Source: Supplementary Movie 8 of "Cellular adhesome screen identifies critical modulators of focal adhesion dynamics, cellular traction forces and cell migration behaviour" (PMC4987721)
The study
The authors use siRNA knockdown in human MCF7 breast cancer cells to look for genes that act on cell-matrix adhesions, cell migration and the traction forces cells apply to their substrate.

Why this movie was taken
It is one of a set of traction force movies, one for mock-transfected control cells and one for each of four knockdowns. By the order in the supplement, this one is the knockdown of PPP1R12B, which codes for myosin phosphatase target 2 (MYPT2). The cells are MCF7 overexpressing the IGF1 receptor, placed on fibronectin-stamped elastic micropillars (2 µm wide, 4 µm apart, hexagonal array), serum starved, then stimulated with IGF1. Red is mCherry-LifeAct (actin). The pillars appear as blue-cyan spots; their tops carry far-red labelled fibronectin. The paper does not explain the green between them. White arrows give the size and direction of the force calculated from each pillar's bending (precision about 2 nN). Scanning confocal, single panel, one frame every 5 min, clock 0 to 395 min. Scale bar 10 µm; arrow scale 20 nN.

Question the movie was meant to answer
With PPP1R12B knocked down, what do the cell and the forces it applies to the pillars do over time under IGF1 stimulation?

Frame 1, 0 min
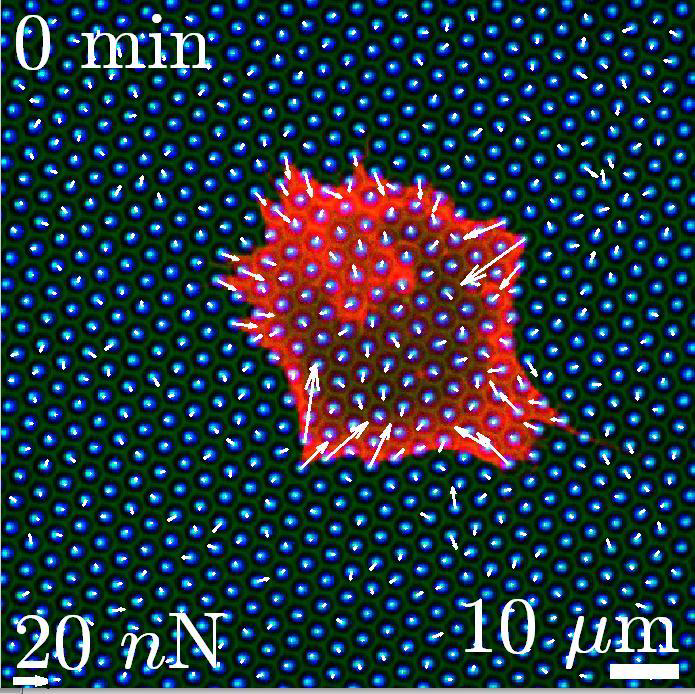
An MCF7 cell overexpressing the IGF1 receptor grips fibronectin-topped pillars through integrin adhesions. Actin filaments link these adhesions to myosin II, which pulls inward and bends the pillars. Myosin pulls when its regulatory light chain is phosphorylated, and myosin phosphatase reverses this. MYPT2 is a targeting subunit that directs PP1 to myosin, so its loss could raise or prolong contraction, although the related MYPT1 may compensate. IGF1 signalling, largely through PI3K and Rac in other cells, drives actin protrusion. The movie therefore probes how protrusion and pulling balance when this brake is weakened.

The cell is already spread, about 40 µm across, and under tension. Its strongest forces, roughly 45 nN, act at corners and point inward, while pillars under its middle barely bend beyond the scatter seen on cell-free pillars. Inward-curved, LifeAct-rich edges span the lower corners, as expected of contractile actin bundles anchored at their ends. The opposite side is ragged, with many short actin-rich points pulling more weakly, so it is probably the more protrusive side. A thin actin process beyond one lower corner could be a filopodium or a retraction fibre. One frame shows no direction of travel, and without the control, these forces cannot be attributed to the knockdown.

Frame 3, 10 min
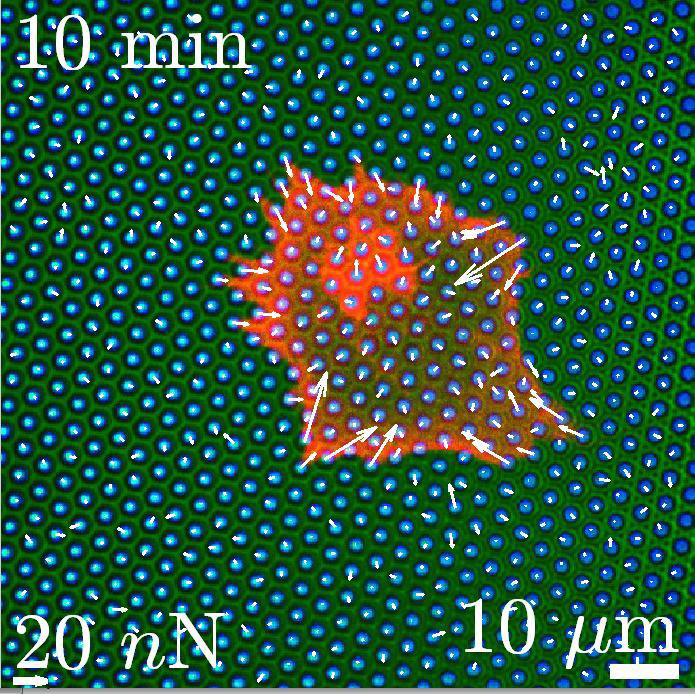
The cell extends its lower-right corner and begins pulling there, a local cycle of protrusion, adhesion and contraction. Within 5 min an actin-filled protrusion advances several micrometres along the path of the earlier thin process. The pillars it reaches bend inward by 10 min at about 15 to 20 nN, so new adhesions are probably already coupled to myosin-driven tension. This favours a filopodium as the earlier process, although protrusions can also follow retraction fibres.

On the opposite side, the outermost left points shorten and release their end pillars, so my guess that the ragged side was more protrusive is not supported so far. The main corner forces largely persist, with the upper-right near 50 nN, while the lower-left tip weakens to roughly half. The framework thus stays under tension while adhesions turn over at its edges. LifeAct dimming toward the right coincides with a probable focus shift and, given the persisting forces, need not mean actin loss.

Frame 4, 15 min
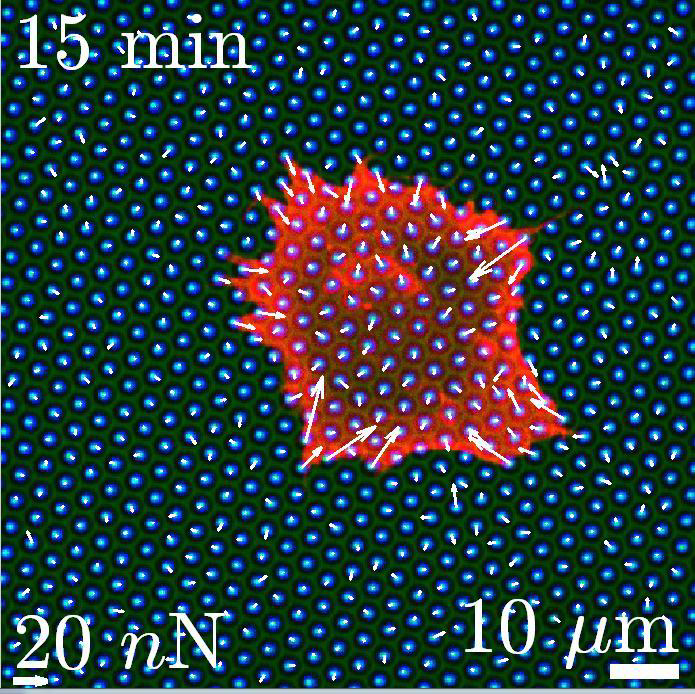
The cell keeps its contractile framework, while its newest grip, at the lower-right corner, loosens. The outermost pillar there relaxes from about 15 nN to roughly 8 nN, close to the scatter on cell-free pillars, and the protrusion narrows to a point just short of it. Its neighbours still bend inward, so probably only the youngest adhesion slipped or failed to mature. The upper-right corner eases from near 50 to about 40 nN, whereas the lower-left forces barely change, showing that tension is adjusted locally.

LifeAct again marks an actin-rich rim along the right side, now in sharper focus, which supports the earlier view that its dimming was not actin loss. Thin actin processes also show at the upper-right corner and left points, but focus may simply have revealed them. The left shortening noted earlier may therefore have been partly optical, and neither side is clearly leading.

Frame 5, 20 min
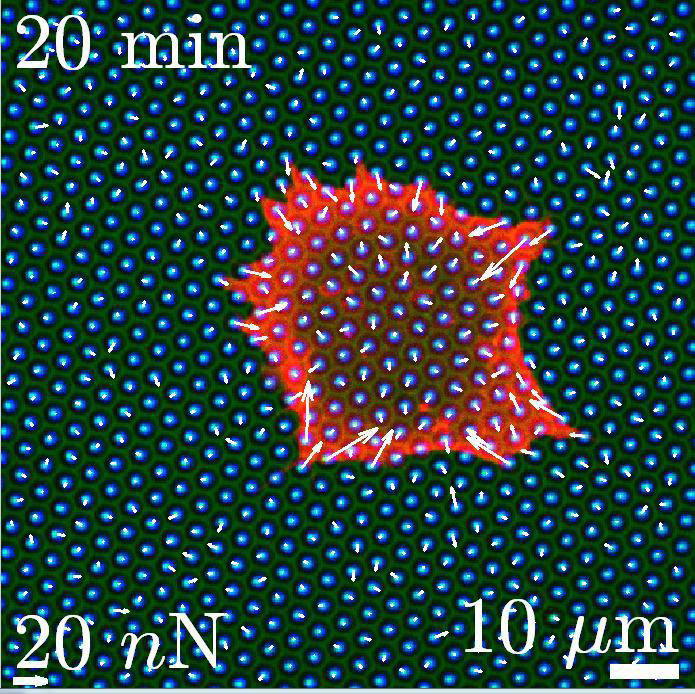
The cell now repeats at its upper-right corner the cycle seen earlier at the lower right: it protrudes, adheres and pulls. Within 5 min an actin-rich tip advances roughly 3 µm, close to the path of the thin process seen there at 15 min, and the pillar it reaches bends inward at about 15 nN. The pillar just behind eases from about 40 to 32 nN, so the new adhesion probably shares load through the same actin bundles, although this pillar was already relaxing.

Beside this corner, the ragged upper edge smooths into an inward curve, suggesting that small protrusions withdrew and tension now spans between anchors. Some thin left processes also disappear, though focus could contribute, as it could to the loss of the central LifeAct streaks.

The lower-corner forces largely hold, and the lower-right tip persists with its outermost pillar still weakly bent. Protrusion thus occurs at loaded corners without collapse of the contractile framework.

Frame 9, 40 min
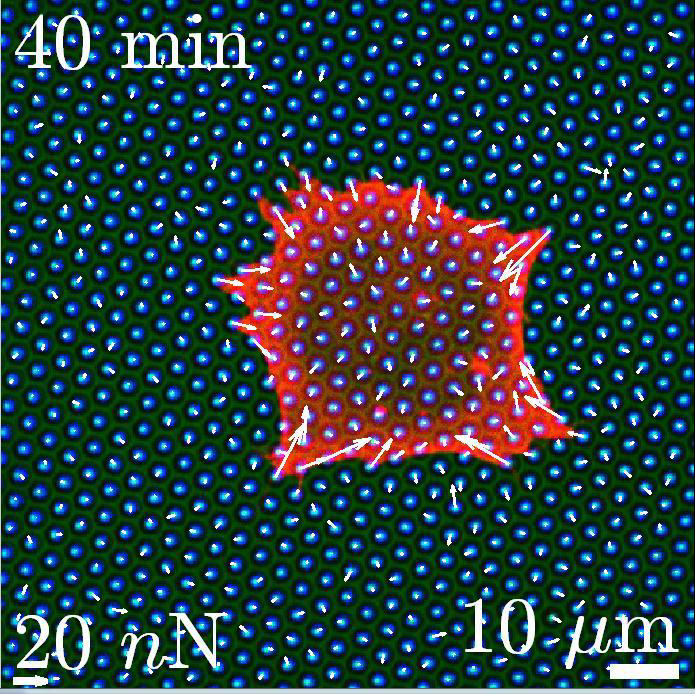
The cell repeats the corner cycle at its lower left and passes load from an older anchor to a newer one. A thin actin process extends diagonally from this corner by 25 min and the corner fills in along its path, taking in a pillar whose inward force climbs from near background to about 25 nN at 30 min and 33 nN at 35 to 40 min. Only after that pillar is loaded does the one just behind it on the left edge fall, from roughly 36 nN at 30 min to 20 nN at 40 min. The upper-right corner shows a similar exchange: its outermost pillar rises from about 15 to 40 nN while the inner one eases to about 22 nN. This strengthens the load-sharing idea, probably because the new adhesions mature and actomyosin bundles re-anchor on them.

Between anchors, the right and lower-left edges become smoother and the tallest upper point withdraws, consistent with line tension along the edges. The cell re-anchors without clear net travel, and nothing here yet isolates an effect of MYPT2 loss.

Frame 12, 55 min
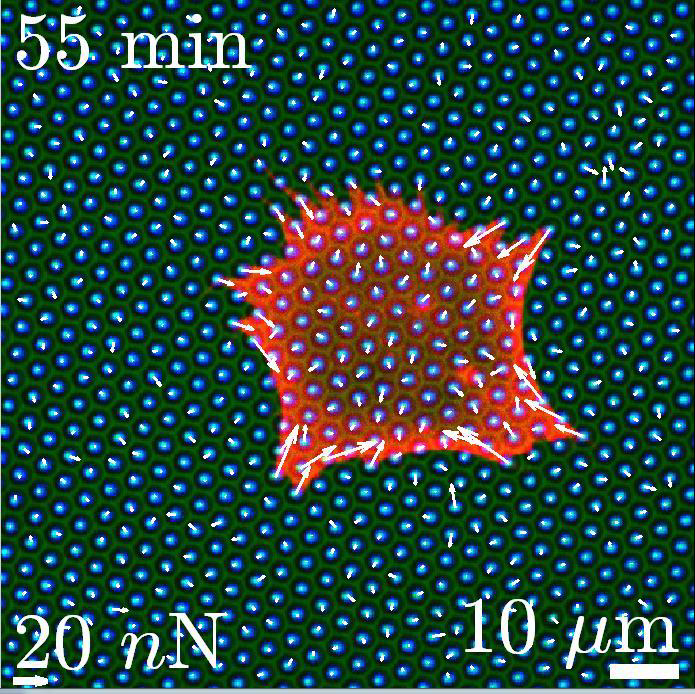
The cell extends its lower anchors while its upper edge lets go, the first hint of a front-back asymmetry. At the lower left, the corner fills in by 45 to 50 min along a thin process present at 40 min, and the next pillar bends inward at about 20 nN by 55 min. The pillar behind it does not unload but gains slightly, from about 17 to 23 nN, and the corner pillar beside it stays above 25 nN, so this new adhesion adds grip rather than taking over load. The earlier left-edge anchor keeps fading, from about 20 to 9 nN. At the lower right, the once-loosened outermost pillar climbs from about 9 to 17 nN while its neighbour holds near 24 nN, so there too new pulling does not unload the older grip.

Along the top, the cell margin withdraws a few micrometres, leaving thin actin processes that are probably retraction fibres. One pillar there falls stepwise from about 24 nN to background, so adhesions or their actin links likely gave way. The upper-right corner stays loaded, so this is not yet directed travel.

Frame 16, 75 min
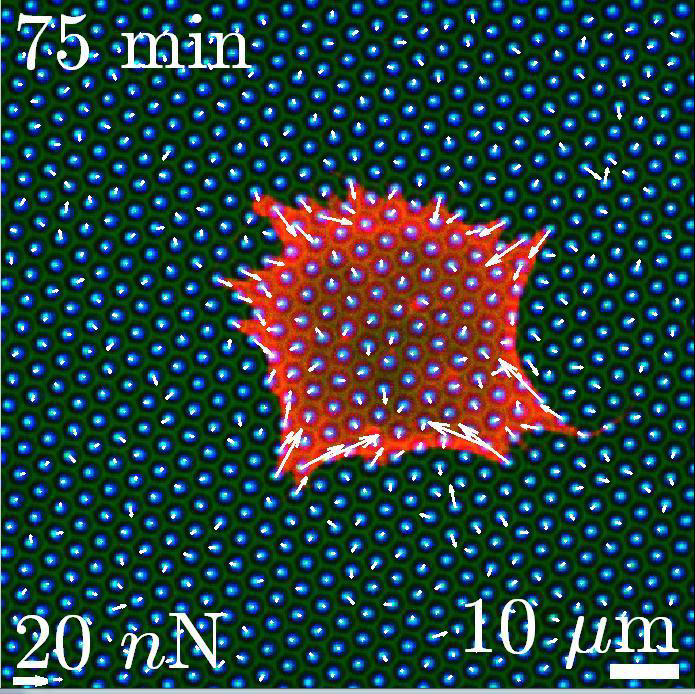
The cell reverses last interval's pattern: it re-grips along its top and lets go at the lower right, so the front-back asymmetry I suggested does not hold. At the upper left, a thin actin process at 70 min is followed by filling-in of the corner, with inward force of about 18 nN on one pillar by 75 min. Other top pillars also bend more, so actin protrusion is probably again coupling new adhesions to myosin.

At the lower right, the tip narrows and its outermost pillar falls from about 18 nN to background, while an inner pillar rises from roughly 25 to 33 nN. The upper-right load also moves inward, the outermost pillar falling from about 32 to 18 nN as its neighbour gains. Load transfer thus runs both ways, probably because tensed bundles pull harder on surviving anchors when another yields. The thin curved process reaching past the released lower-right pillar looks more like a filopodium than a retraction fibre.

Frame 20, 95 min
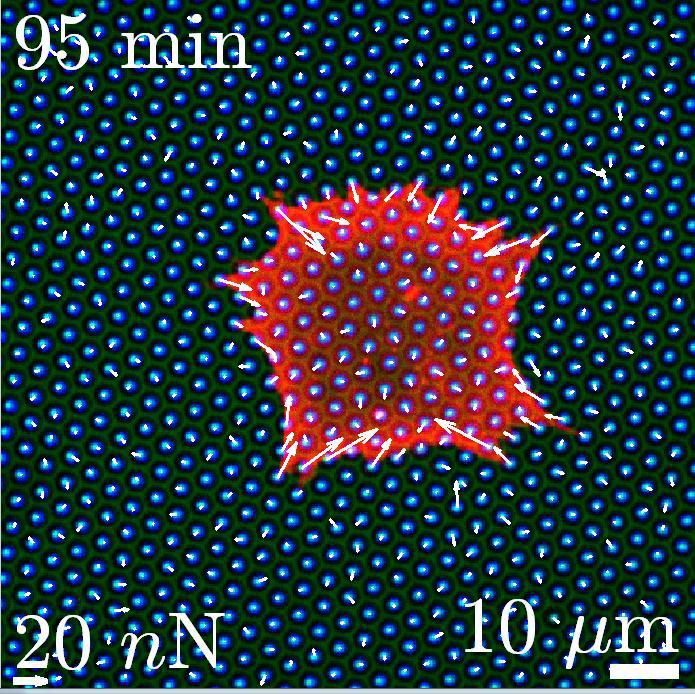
The cell shifts grip from its lower-right side to its upper left while staying in place. At the upper left, inward force on the main corner pillar climbs steadily from about 20 to 37 nN as the tip beyond it thins. The adhesion first loaded near 70 min has probably strengthened as myosin pulled on it, so losing the leading tip need not mean losing the anchor.

Along the lower right, one pillar drops from roughly 30 to 18 nN between 80 and 85 min, suggesting adhesion slip or actin detachment. The neighbouring bottom-corner pillar eases more gradually, from about 30 to 12 nN, while the one inside it stays strong. The thin curved process is gone by 80 min, but a straight one reaches past the same pillar at 90 min and has shortened by 95 min. Repeated extension and withdrawal is what a probing filopodium would do, whereas a retraction fibre would not regrow, although focus could add to the change and no protrusion has followed yet.

New actin-rich points form along the top right and the bottom edge fills out, with nearby pillars reaching about 20 nN. Contraction thus coexists with renewed protrusion, without general relaxation.

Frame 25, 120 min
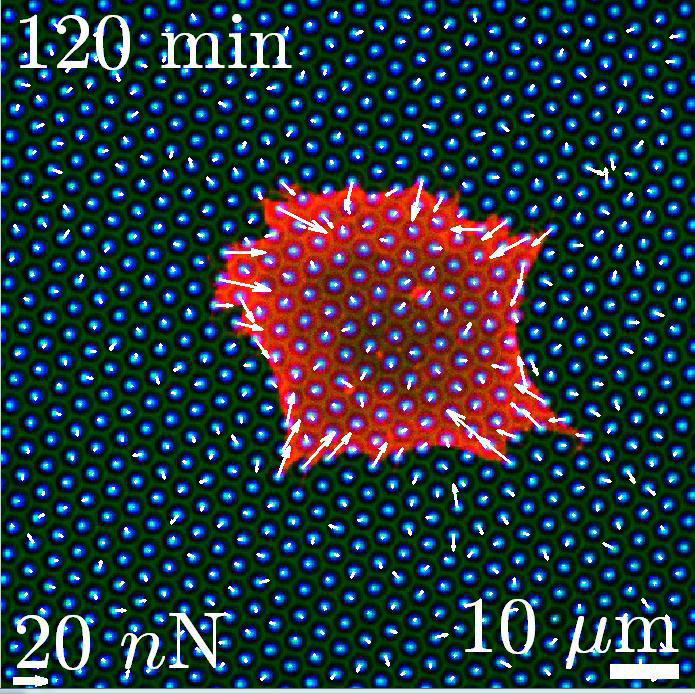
The cell opens a new gripping zone on its left side, where thin actin points become a broad lobe. By 105 min a point reaches a pillar above the existing left anchor. That pillar bends inward from near background to about 24 nN by 115 min, and the anchor below strengthens from roughly 19 to 29 nN. Actin then fills the gap, forming a blunt front by 120 min. This suggests branched, perhaps Rac-driven assembly between points already coupled to myosin. The ragged side is now clearly protrusive, unlike early in the movie.

Load also redistributes elsewhere. At the bottom right, the outer pillar recovers from about 12 to 24 nN while its inner neighbour eases from 37 to 29 nN, so the earlier drop did not mean permanent loss of that adhesion. At the lower left, an inner pillar falls from about 31 to 16 nN and the thin tip beyond withdraws. The opposite right side still holds, so the lobe does not yet produce travel.

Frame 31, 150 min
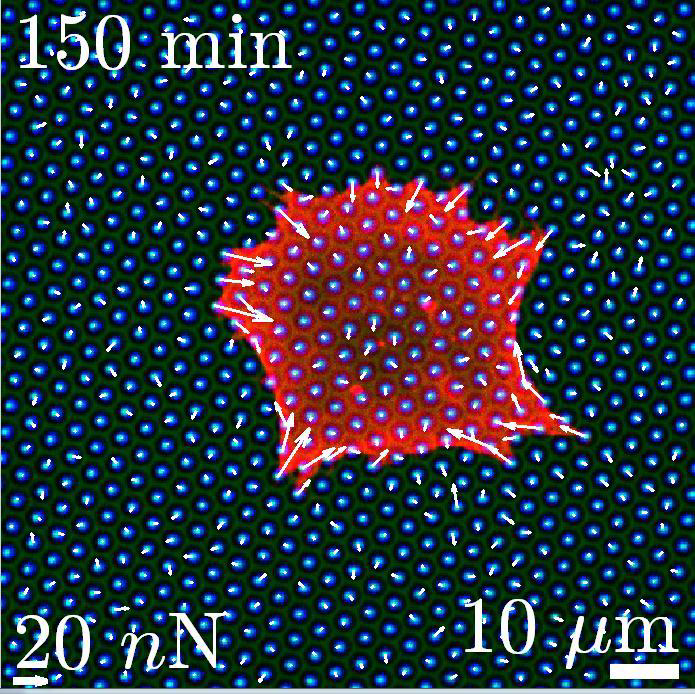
The cell strengthens its left lobe by pulling rather than by advancing it. The lobe's lowest pillar climbs from roughly 11 nN at 120 min to 28 nN at 135 min and levels off near 33 nN by 145 min. The middle pillar holds near 28 nN until 130 min, then falls to about 17 nN within 10 min as the lowest one makes its largest gain, while the front stays in place. The lobe's newer adhesions have probably coupled more firmly to myosin and taken over shared load.

Two lower corners extend as well. At the lower right, the thin process fills in with actin within 5 to 10 min, and the pillar at its tip later bends inward at about 16 nN, so this process behaved like a filopodium guiding a protrusion. At the lower left, corner force rises from about 18 to 32 nN as a small tip begins gripping the next pillar.

New actin points load pillars along the top at about 10 to 20 nN, while the upper-left edge retreats and its anchor eases from about 32 to 24 nN. Gripping on opposing sides probably explains why the cell stays put.

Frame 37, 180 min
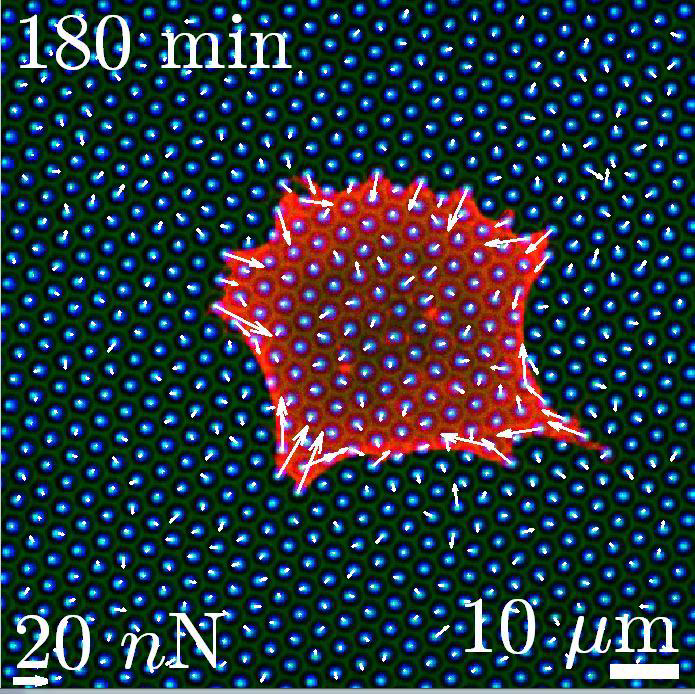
The cell tightens its grip at several corners at once, adding force more than passing it along. At the lower left, actin fills the small tip seen earlier and the pillar it reaches climbs over the interval from about 12 to 37 nN. The older anchor beside it holds near 32 nN, and the next pillar along the left edge rises from roughly 21 to 31 nN. New adhesions have probably strengthened while myosin pulls harder on this corner's actin bundles.

The lower-right tip pillar also gains, from about 18 to 26 nN, and by 180 min a thin actin process reaches beyond it. At the upper left, actin fills in the retreated corner and a newly loaded pillar reaches about 20 nN. The left lobe instead concentrates its load: its middle pillar falls from about 19 to 9 nN while the lowest stays near 35 nN.

Stronger, opposing pulls keep the cell in place. Weakened myosin dephosphorylation could contribute, but IGF1 or adhesion maturation could explain the gain equally well.

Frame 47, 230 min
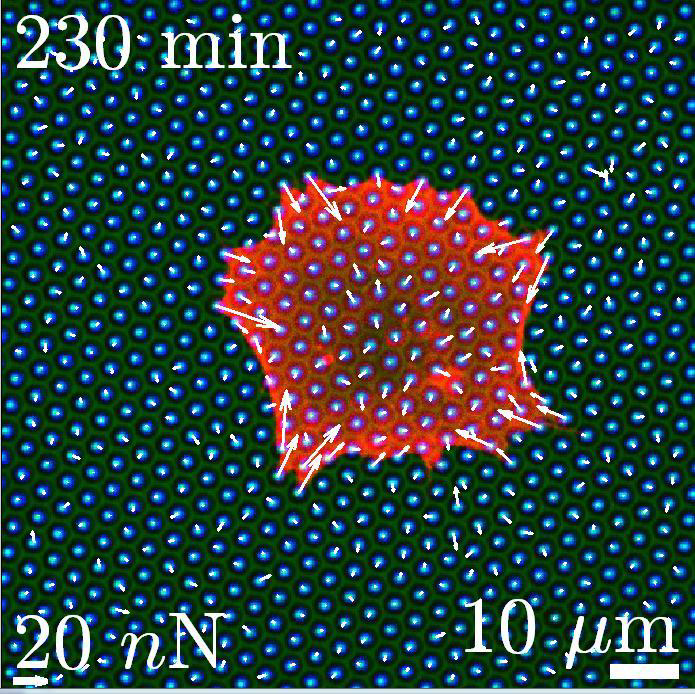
The cell moves its grip from the lower-right extension to its upper corners. The thin lower-right process first thickens with actin and pulls the next pillar, which peaks at about 15 nN around 195 to 200 min, then is released by 210 to 215 min as the process shortens. The older tip pillar yields just afterwards: it holds near 23 nN until 205 min, drops to about 14 nN by 210 min and reaches background by 230 min. The youngest adhesion probably gave way before it could mature and the older one then slipped in steps, while pillars further in still pull at 17 to 26 nN.

Just below the upper-right corner, actin fills in around a right-edge pillar. Its force rises from about 11 to 30 nN by 215 min, then plateaus. An upper-left pillar climbs from about 12 to 30 nN, consistent with gradual adhesion strengthening, while the outer lower-left pillar eases from about 37 to 24 nN and the left lobe holds near 36 nN.

By 230 min the smooth lower rim has become ragged, with a new actin point, suggesting renewed protrusion where a contractile bundle had spanned, though focus may exaggerate the rim's loss. Tension is again redistributed without travel.

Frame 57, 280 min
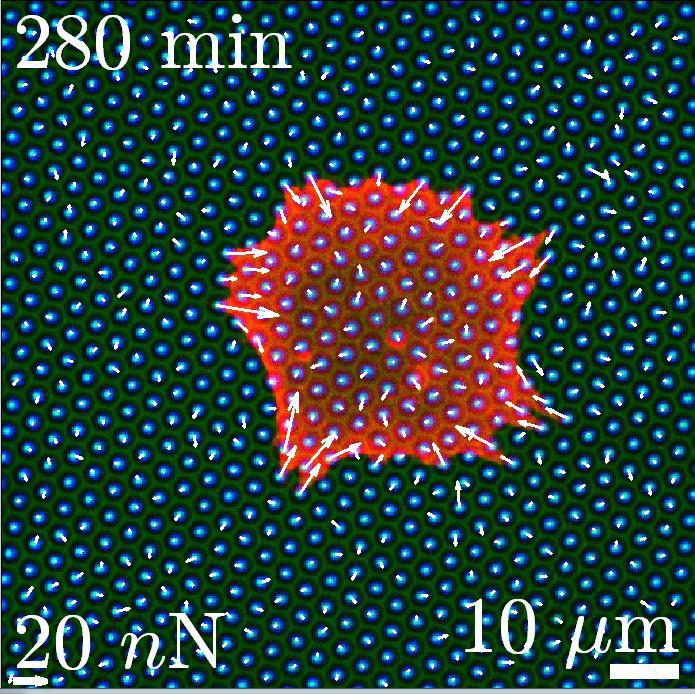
The cell keeps pulling from its left lobe while loosening its right side, again without clear travel. In the lobe, the upper pillar rises from about 17 to 25 nN and two formerly weak neighbours reach about 15 nN, while the strongest pillar holds near 36 nN. Probably more of the lobe's adhesions are now coupled to myosin, since its front does not advance.

On the right edge, the pillar below the upper corner falls from roughly 30 to 22 nN between 255 and 265 min, then to about 16 nN, and the corner pillar eases from about 33 to 26 nN. A neighbour further in reaches about 15 nN, so some load probably moves inward. At the lower right, inner force drops from about 26 to 14 nN and the margin beside it withdraws, leaving a slender, still-pulling tip.

The actin point on the lower edge broadens and its pillar reaches about 15 nN, supporting renewed protrusion there. Continued local release shows that adhesions or their actin links still turn over under the knockdown.

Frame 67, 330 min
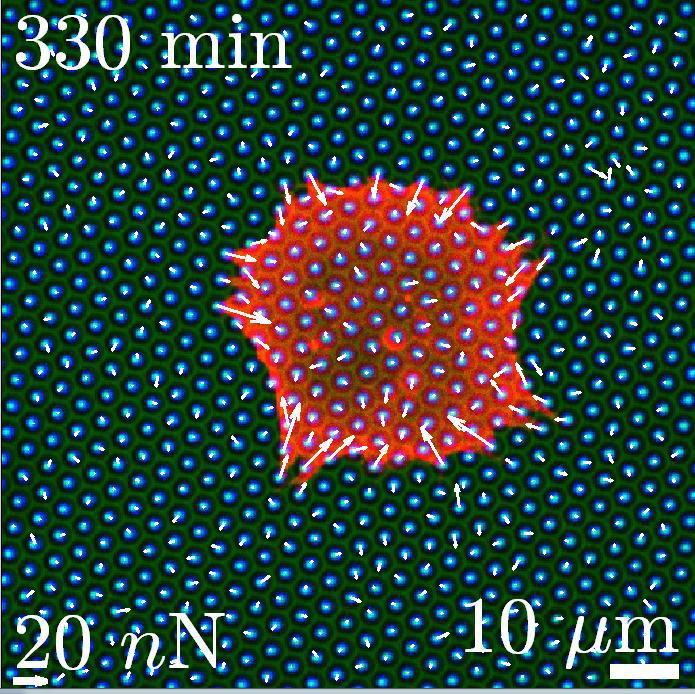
The cell draws in its overextended corners and pulls harder along its lower edge. The renewed protrusion there is now a firm anchor: its pillar climbs from about 15 to 25 nN, and the one beside it toward the right from about 24 to 31 nN, so probably more myosin tension now passes through these adhesions. The small actin tip beyond them withdraws.

The upper-right corner pillar holds at 22 to 26 nN until 305 min, then falls to about 15 nN by 315 min, and the corner retracts. So quick a fall suggests slip or loss of an actin link rather than slow relaxation of myosin. A pillar further in rises from about 15 to 20 nN over the same minutes, so part of the load is again passed inward. The slender lower-right tip also loses grip, from about 14 nN to near 7 nN with a brief recovery around 315 to 320 min, and the outermost lower-left pillar eases from about 20 to 8 nN.

The left lobe breaks back into points as its margin recedes between them, yet its main pillar still pulls at about 31 nN. With MYPT2 targeted, contraction persists while corner adhesions keep letting go, and the cell stays in place.

